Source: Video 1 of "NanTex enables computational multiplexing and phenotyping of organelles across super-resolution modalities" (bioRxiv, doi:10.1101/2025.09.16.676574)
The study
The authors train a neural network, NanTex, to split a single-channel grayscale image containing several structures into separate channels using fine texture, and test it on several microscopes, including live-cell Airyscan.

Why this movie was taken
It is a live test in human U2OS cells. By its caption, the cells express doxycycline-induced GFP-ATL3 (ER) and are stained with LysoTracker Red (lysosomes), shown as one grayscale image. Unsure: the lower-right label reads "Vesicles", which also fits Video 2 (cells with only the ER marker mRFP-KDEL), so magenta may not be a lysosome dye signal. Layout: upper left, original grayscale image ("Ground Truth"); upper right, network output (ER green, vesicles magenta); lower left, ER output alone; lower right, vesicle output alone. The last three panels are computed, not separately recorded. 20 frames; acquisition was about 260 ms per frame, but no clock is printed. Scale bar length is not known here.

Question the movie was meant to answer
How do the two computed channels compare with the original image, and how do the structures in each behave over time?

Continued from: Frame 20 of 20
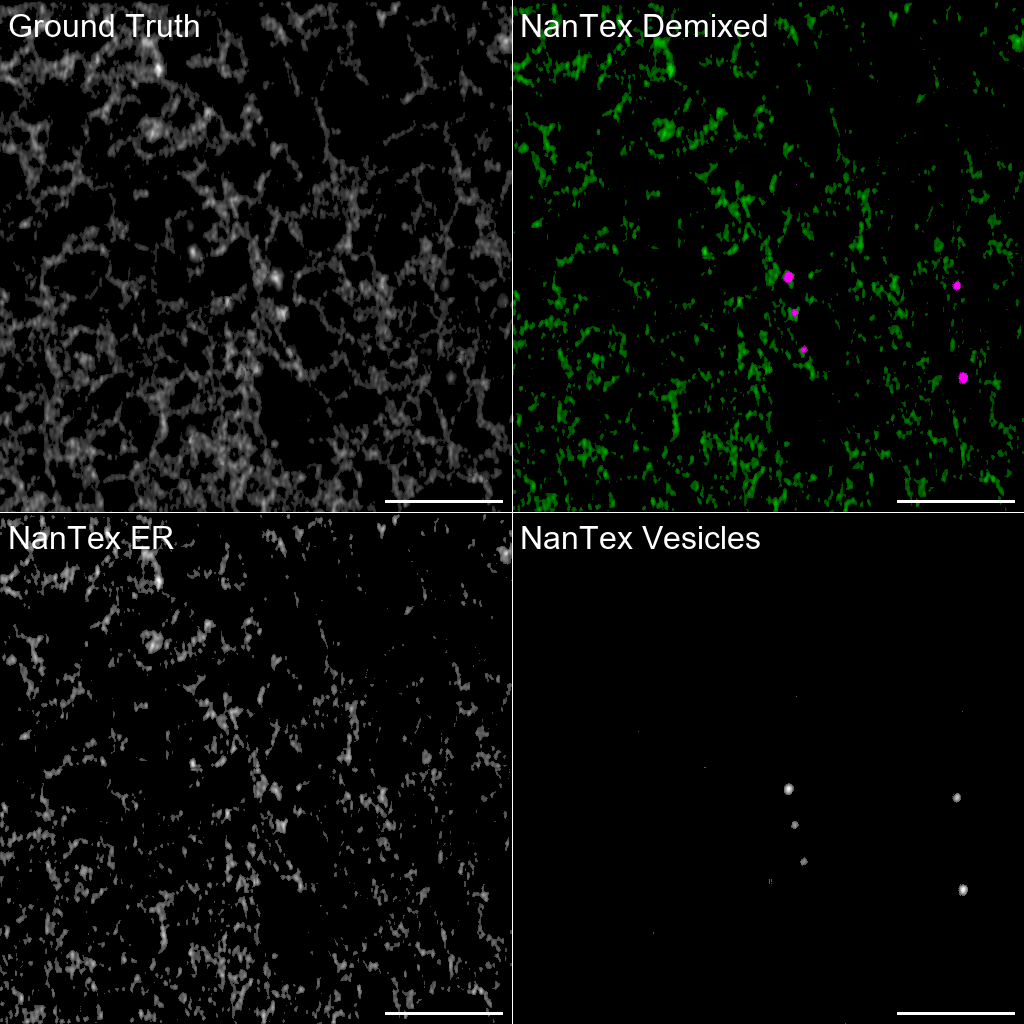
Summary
The peripheral ER of this U2OS cell is a connected tubule network that rewires while small vesicles move among its polygons. In other work, atlastin-mediated fusion forms the three-way junctions of such networks, and ATL3 tends to cluster at them (PMC6588657); individual fusions are not resolved here. If displayed frames are consecutive at 260 ms, the movie lasts about 5 s. The true interval may be longer: one step changes the mesh about as much as three to seven steps do in the companion ER-only movie. That is another cell with another marker, and faint signal flickering in and out also contributes.

From frames 1 to 7 polygons redraw and an upper-left patch thickens, then persists, thinning briefly near the end. The ring beside the brightest vesicle opens and is gone by frame 10; another closes under the central vesicle in frame 13 and stays there, reshaped, to frame 15. The large ER gap narrows by about a fifth by frame 7 and is wide again by frame 9. A thin tubule narrows it in frame 15 and is gone by frame 16, and the gap survives to frame 20.

Vesicles mostly take short steps, pause or reverse. Longer runs are suggested, but identities between frames are uncertain, and several vesicles probably leave focus.

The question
The movie answers partly. The outputs capture the broad division: ER signal follows the mesh, and most vesicle calls fall on compact spots. They lose detail, however. The ER output keeps only a little over a third of the area showing signal in the original, breaking continuous tubules, and spots switch channel: the bottom vesicle is called strongly in frame 7 but only as ER in frame 13, and the gap body goes to ER in frame 16 and back in frame 17. Contact with ER does not consistently predict these switches. Calls go from about six (frame 1) to ten (7), four (13), ten (15) and five (20) without matching changes in the original, and each frame is scaled to its strongest call, so they do not count vesicles.

Dynamics are read best from the original: the ER rewires while vesicles mostly step and pause. Without separately recorded channels, demixing accuracy remains untested. So does lysosomal identity: the same network calls about two dozen vesicles per frame in the companion ER-only movie, so a call does not require a lysosome dye.

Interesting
1. The upper-left ER patch stays in place from about frame 4 to frame 20 while surrounding tubules rearrange. It could be a small sheet, a tight tubule matrix or an ATL3-rich cluster of junctions; in other cells, packed, fast-moving tubules have been mistaken for sheets (PMC6314542). I am fairly sure it persists, but not what it is. Faster super-resolution imaging with a luminal ER marker and sheet or tubule markers would distinguish these.

2. The large ER gap narrows and widens yet survives, and bodies move inside it (frames 11 to 17). An unlabelled organelle may exclude ER, or tubules may simply border open cytoplasm; moving bodies favour the second. My confidence is low. Co-labelling mitochondria, endosomes and plasma membrane, with z-stacks, would test this.

3. The central vesicle, if it is one organelle, barely moves between frames 13 and 15 and stays at the upper edge of an ER ring that flattens and widens beneath it. It may be held at that membrane, or cytoskeletal anchoring may hold it beside the ring. I am moderately sure of the pause and unsure of its cause. Separate-channel tracking, a contact-site reporter and nocodazole would help.

